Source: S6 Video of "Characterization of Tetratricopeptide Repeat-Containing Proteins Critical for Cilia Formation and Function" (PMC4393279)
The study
The authors look for genes encoding tetratricopeptide repeat-containing (TTC) proteins that may be related to cilia. They knock down candidate genes in zebrafish embryos with antisense morpholinos and examine the embryos and their cilia.

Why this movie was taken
It is one of a set of high-speed recordings of cilia in the pronephric duct, comparing a control embryo with embryos injected with morpholinos against different TTC genes. This one is a ttc39c morphant (4 ng morpholino per embryo) at 60 hours post fertilization, treated with PTU to block pigmentation and with BDM, and embedded in agarose. Single greyscale panel, no fluorescent marker is described; 63x oil objective. Anterior is to the left. The red line is drawn on the movie to mark the position used for a kymograph of cilia movement. Captured at 200 frames per second (5 ms per frame), replayed at 30; the printed clock runs from 0 to 1050 ms. Scale bar 5 µm.

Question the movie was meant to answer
How, if at all, do the cilia in the pronephric duct of this ttc39c morphant move?

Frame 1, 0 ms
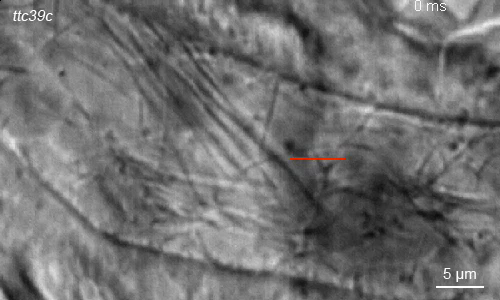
The pronephric duct is the embryo's kidney tubule, an epithelial pipe whose cells extend motile cilia into the lumen. In zebrafish, multiciliated cells with tufts of cilia are interspersed among singly ciliated transporting cells [PMC1781496]. Axonemal dyneins slide the doublet microtubules to bend each cilium, and the propagating waves help drive fluid toward the cloaca; when they fail, fluid often backs up and the tubule swells. TTC proteins carry repeats that bind other proteins, and some work in intraflagellar transport: loss of TTC26, for instance, leaves cilia short and slow-beating [PMC3936282]. This recording asks whether cilia still beat when ttc39c is knocked down. BDM inhibits muscle myosin rather than axonemal dynein, so it should quiet twitching and heartbeat while sparing the ciliary motor.

Here the morphant duct has built cilia: long, fine, nearly parallel filaments, visible by refractive contrast, run obliquely between the two dark boundary lines and converge posteriorly, probably as a multiciliated tuft. Thinner single filaments lie anterior to the tuft, beneath it and further back. Loss of cilia is therefore not the phenotype in this stretch. The boundaries lie roughly 20 µm apart, which would be wide for a lumen, but I can't tell whether they mark the lumen or the outer tubule wall, so dilation stays open. One frame can't separate beating from paralysis. The kymograph line sits just above a thin forked filament beside the tuft, so it tests that filament rather than the tuft.

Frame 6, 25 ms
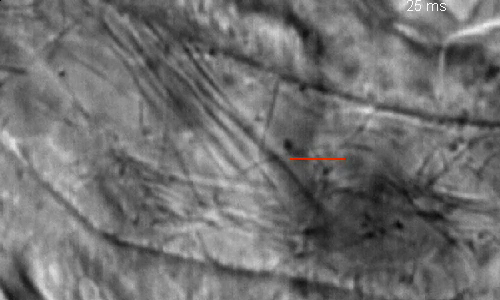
At least one cilium in this ttc39c morphant beats. At the anterior end, where a thin cilium enters from the duct's upper edge just ahead of the tuft, its visible shaft swings about 0.8 µm posteriorly between 5 and 20 ms and has turned back by 25 ms, most of one stroke at a normal-looking pace. A reversal this quick needs dyneins sliding doublets, so knockdown has not silenced every axoneme, and BDM has not poisoned the motor.

The oblique tuft behaves differently. Its long filaments keep the same spacing and curvature at every 5 ms step, with no bend travelling along them, and most of the finer cilia beneath and posterior to them also hold still. Since control pronephric cilia in this study beat at about 38 Hz, 25 ms should cover nearly a full cycle. Missing dynein arms, faulty regulation or a pause could explain a still tuft beside a moving cilium. Under the kymograph line, the thin forked filament loses its posterior arm, which may be active bending or passive wobble.

Among the dark granules near the posterior end of the tuft, one sharpens and shifts by less than 0.5 µm, probably by diffusion or slight focal drift rather than cilia-driven flow.

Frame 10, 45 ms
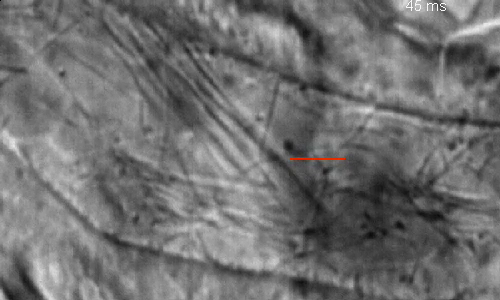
The thin anterior cilium keeps beating while the tuft stays still. It swings back anteriorly by 35 ms and then turns posteriorly again, so its first full cycle takes about 30 ms, close to the rhythm of control cilia in this study (about 38 Hz). A regular reversal with little pause means its dynein activity is still switching between opposite sides of the axoneme, which is what a working beat requires.

The oblique tuft and most of the finer cilia below and behind it keep their spacing and curvature over the same 20 ms, with no bend starting or travelling along any filament. The record now spans 45 ms, longer than one cycle of the beating cilium, so a normal continuous beat is unlikely in the tuft. Because the whole tuft is static, its dyneins are probably inactive or unregulated rather than merely out of step between cilia. A long pause or very slow beat is still possible.

The small dark granules hold their places, including the one beside the kymograph line. One small beating cilium is evidently not enough to move fluid visibly there, if the granules are in the lumen at all.

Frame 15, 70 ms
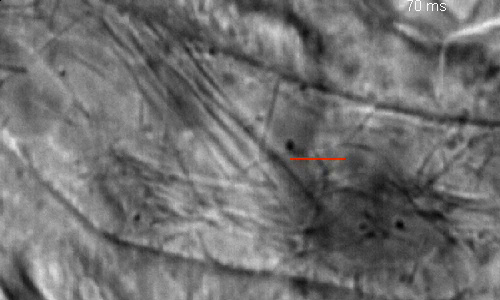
The contrast between one beating cilium and a still tuft persists. The thin anterior cilium reaches its posterior limit again near 55 ms and is back at its anterior limit by 65–70 ms, so two cycles have now taken about 32 ms each, near 31 Hz. That regularity argues for a self-sustained dynein beat rather than thermal jitter.

The oblique tuft, the slender filament just anterior to it and most of the finer cilia below keep their shape and spacing at every 5 ms step, so a complete beat is not hidden between the endpoints. A cilium beating at the anterior cilium's rate would have finished two cycles by now. The tuft axonemes are probably present but not actively bending; these images can't say whether the dynein arms are missing or just not activated.

Focus changes too. Dark granules beside the kymograph line, under the tuft and posterior to it gradually sharpen together while barely moving sideways. This shared change favours slight axial drift of the tissue over the diffusion I suggested earlier, and it gives no sign of cilia-driven flow.

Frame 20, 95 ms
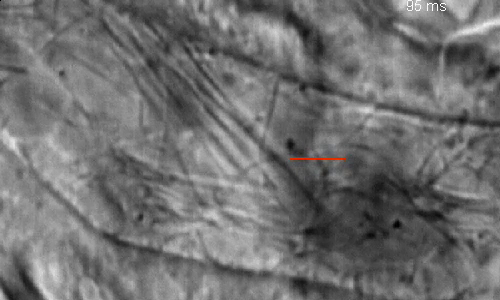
The anterior cilium completes its third cycle, posterior near 85 ms and anterior again by 95 ms, still at about 31 Hz. Its bend appears first near the duct's upper edge and reaches the part about 5 µm deeper roughly 15 ms later, so a wave travels along the shaft as in a propulsive beat, though one cilium moves little fluid.

The oblique tuft and most of the crossing filaments beneath it keep their curvature and spacing at every 5 ms step through those three cycles, so the tuft's axonemes probably lack effective dynein-driven bending, although a longer pause remains possible.

The granules tell us more this time. The one beneath the tuft moves posteriorly by roughly 0.3 µm, while the one behind the tuft creeps a similar distance anteriorly and the one beside the kymograph line barely moves. Opposing steps of this size suit Brownian motion of submicron particles in watery fluid, so these granules are probably suspended in the lumen. This weakens my last note's preference for tissue drift, though focus may still contribute. Nothing here indicates a shared, cilia-driven current.

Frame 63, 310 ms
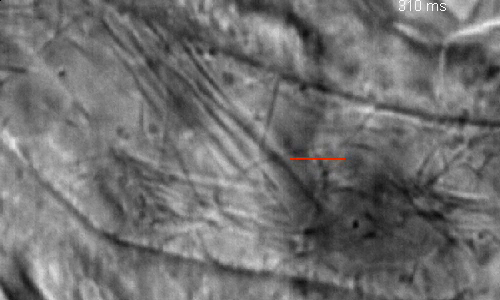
The morphant's cilia now divide into three behaviours. The thin anterior cilium beats on at about 31 Hz, adding seven cycles since 95 ms at much the same amplitude, with each bend running from the duct's upper edge into the lumen. Its dyneins, ATP supply and control switch must be working.

The oblique tuft and most crossing cilia beneath it have the same curvature and spacing at 310 ms as at 95 ms, with no stroke at any step, so a brief pause is a poor explanation for the tuft.

Other thin filaments move without rhythm. The posterior arm of the fork below the kymograph line is dark at about 105–110, 200–225 and 270–295 ms and faint between. The slender filament between the beating cilium and the tuft shifts about half a micron toward the tuft near 215–250 ms. Either could be weak, irregular dynein activity or passive wobble.

The granule beside the line has blurred and the one behind the tuft has gone, while another comes into focus nearer the tuft's posterior end by about 250 ms. Cilia and walls keep their focus throughout, so the granules are probably diffusing in depth; this weakens my 70 ms suggestion of tissue drift. None shows sustained transport.

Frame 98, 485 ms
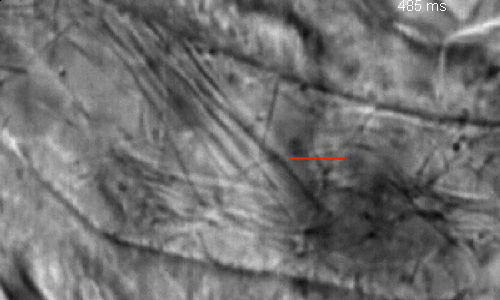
The anterior cilium's beat continues without a break, about five more cycles by 485 ms, so its 31 Hz rhythm has lasted nearly half a second. The oblique tuft and most of the cilia fanning out posteriorly hold their shape and anchorage at every step; at the same rate they would have completed about fifteen cycles. The tuft's axonemes therefore probably cannot start or sustain dynein-driven bending, even though a neighbour in the same fluid can.

The forked filament beneath the kymograph line opens near 320–335, 375–405 and 435–445 ms and closes between, at uneven intervals of some 50–60 ms. That is the filament the line was drawn to sample, and it moves repeatedly. Weak, poorly timed dynein activity could do this, and so could thermal wobble of a slender cilium through the focal plane; the movie doesn't decide.

Particles keep entering and leaving focus while the cilia stay sharp. The granule near the tuft's posterior end has gone by 390 ms, and another, near the upper wall posteriorly, sharpens by about 460 ms and stays nearly in place, as expected for diffusion in fluid that is not being strongly pumped. I can't tell whether the lost granule diffused away or was carried off.

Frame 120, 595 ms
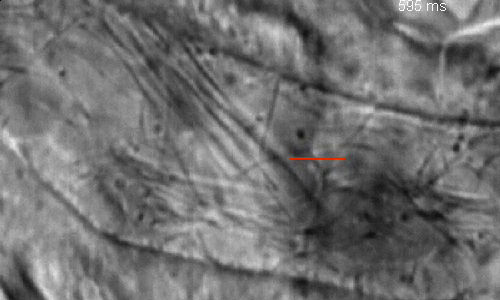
A second anterior filament makes a large excursion. The slender filament between the beating cilium and the tuft straightens into a long line across the lumen around 515–535 ms, leaves that position while a short dark tip shows near the tuft's lower edge at 545–555 ms, and is back near its starting line by about 575 ms. It goes out over roughly 40 ms and returns in about 20 ms. A single broad sweep with a fast return is more than I would expect from thermal wobble, so slow or intermittent dynein activity is probable, though a push from the neighbouring cilium can't be excluded. That neighbour still beats at about 31 Hz.

The main tuft remains still. Its oblique filaments and the thin straight filament running from them toward the upper wall keep their anchorage and curvature through 595 ms, so any paralysis belongs to the tuft, not to every cilium. The fork under the kymograph line opens again near 490–510 ms.

The granule just above the line sharpens and creeps roughly 1 µm toward the upper wall. Others come into focus behind and below the tuft. These mixed changes fit diffusion in weakly stirred fluid, with no shared posterior current.

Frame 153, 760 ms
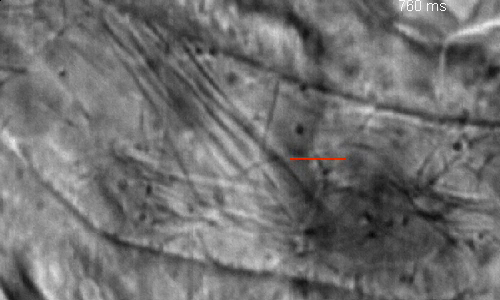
The morphant's tuft is still motionless: its filaments have the same anchorage, spacing and curvature at 760 ms as at 595 ms, and most of the posterior fan shows no stroke either. Beside it, the thin anterior cilium adds about five cycles at the same 31 Hz, so the stillness of the tuft is not a failure of the whole embryo, of its ATP supply or of the imaging conditions.

The slender filament that swept across the lumen earlier makes no further excursion in this interval. If that sweep was an active stroke, its motor fires rarely, with long rests.

The fork under the kymograph line opens near 615–630 and 690–720 ms, each time as the posterior arm comes up and then drops out again. The uneven spacing doesn't resemble the neighbour's beat, and it stays unclear whether this is weak bending or passive wobble.

A granule behind and below the tuft is sharpest near 675 ms and has nearly faded by 750 ms, shifting sideways by only about 0.3 µm. If it is suspended in the lumen, it is probably diffusing in depth, and the local current is no more than a few µm/s. It could also be trapped among the cilia.

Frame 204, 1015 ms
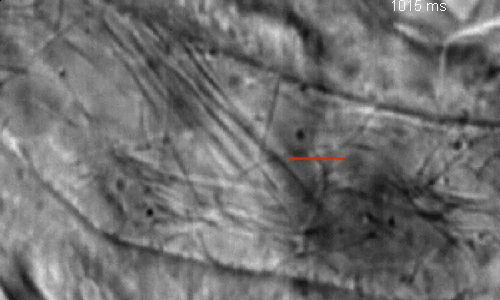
The slender anterior filament sweeps again. It stretches into a long line across the lumen at about 895–920 ms, shows a short dark tip near the tuft's lower edge at 925–940 ms, and is back by roughly 955–970 ms. This closely resembles its sweep 380 ms earlier, with a slow outward phase and a quicker return. A similar path taken twice strengthens slow or intermittent dynein activity over thermal wobble. The thin cilium beside it goes on beating at about 31 Hz, so two anterior cilia probably have working motors of very different quality.

The tuft is motionless a full second into the recording, about thirty cycles of its neighbour. Its filaments keep their anchorage, curvature and spacing from 760 to 1015 ms, so a pause or slow beat is now hard to sustain for them. Below the kymograph line the fork opens near 765–790 and 845–885 ms, still without a regular period.

A granule beneath the tuft sharpens, drifts about 0.7 µm posteriorly until 960 ms and then stays put. Another appears at the end of a thin filament and shifts by less than half a micron, perhaps tethered there. Neither suggests a steady ciliary current.

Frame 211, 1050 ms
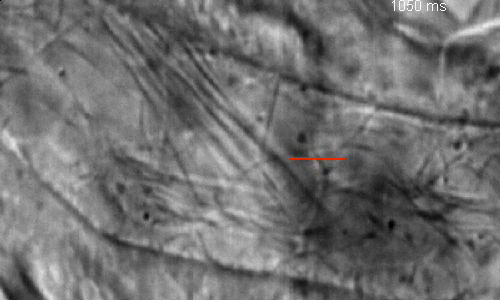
The duct ends the recording as it began, with mixed motility. The thin anterior cilium still oscillates, reversing within these last 35 ms though with a somewhat smaller swing, about 0.4 µm. The tuft's anchorage, spacing and curvature are unchanged at 1050 ms, in time for a full beat at its neighbour's rate, and most of the posterior fan is equally still. Below the kymograph line the curved filament fades by 1030 ms and the dark posterior arm of the fork returns from about 1035 ms, one more of its irregular openings.

The granule beneath the tuft drifts roughly half a micron anteriorly and toward the lower wall, while the one above the line shifts slightly posteriorly, so there is no common flow along the duct; steps this size suit diffusion. The granule I thought might be tethered to a thin filament fades after 1025 ms, weakening that idea.

So ttc39c knockdown probably leaves cilia assembled here while many fail to beat, some move irregularly and at least one beats at about 31 Hz. That is a mosaic, partial motility defect rather than uniform paralysis, and one morphant can't establish that it is specific to ttc39c.

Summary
The pronephric duct is an epithelial tube whose motile cilia normally bend by dynein-driven sliding of axonemal doublets and help move fluid toward the cloaca. This ttc39c morphant duct has built long cilia, and their motility is mixed. The oblique tuft and most of the posterior fan keep their anchorage, spacing and curvature from 0 to 1050 ms, shifting no more than the duct wall (under about 0.1 µm). Just anterior to the tuft, one thin cilium beats throughout at about 31 Hz, swinging roughly 0.8 µm, with each bend travelling from the duct's upper edge into the lumen. The control embryo's cilia beat together at about 38 Hz. A slender filament between this cilium and the tuft makes two similar sweeps, at about 515–575 and 895–970 ms. The forked filament under the kymograph line opens and closes a dozen or so times at uneven intervals.

Small granules, probably in the lumen, enter and leave focus and shift in different directions while the walls stay fixed. This suits diffusion without a steady current. BDM probably also stopped the heart and hence glomerular filtration, so slow fluid can't be blamed on the cilia alone. The supplied kymograph, sampled posterior to the drawn line, shows a steady wall, a nearly steady filament and a wandering granule, so it misses the beating cilium.

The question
The cilia move unequally: the tuft is effectively immotile, a few thin filaments move slowly or irregularly, and at least one beats regularly near the control rate. The movie answers this clearly for the tuft and for the beating cilium, since stillness and beat were both followed at every 5 ms step. It answers only partly for the fork and the slender anterior filament, where weak dynein activity is likely for the sweeps and undecided for the fork. The regular beat under BDM shows that the drug does not by itself stop ciliary dynein here. One embryo can't show that ttc39c loss causes the defect or rule out morpholino off-target effects, and mosaic knockdown could leave some cells nearly normal.

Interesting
1. A cilium beating at 31 Hz lies beside a tuft that does not move. Its cell may have received less morpholino or may be of another type, or ttc39c may matter more in multiciliated cells. I am confident of the contrast but not its cause. Mosaic labelling of morpholino-containing cells, a stable mutant and mRNA rescue would separate these.

2. The slender anterior filament sweeps out and returns faster, twice, about 380 ms apart. This looks like a slow or intermittent stroke, as from too few or poorly regulated dynein arms, but a push from the beating neighbour is possible. My confidence in dynein activity is moderate. Longer recordings, compared with ATP-depleted cilia, and dynein-arm staining would test it.

3. The tuft shows not even the wobble seen in thin filaments nearby, and it spans some 25–30 µm, longer than the bundle visible beating in the control. Its cilia may be bundled together, overlapping, or locked in rigor, or some of these lines may not be cilia at all. My confidence is low. Acetylated-tubulin labelling and electron microscopy would settle what they are and whether their dynein arms are present.

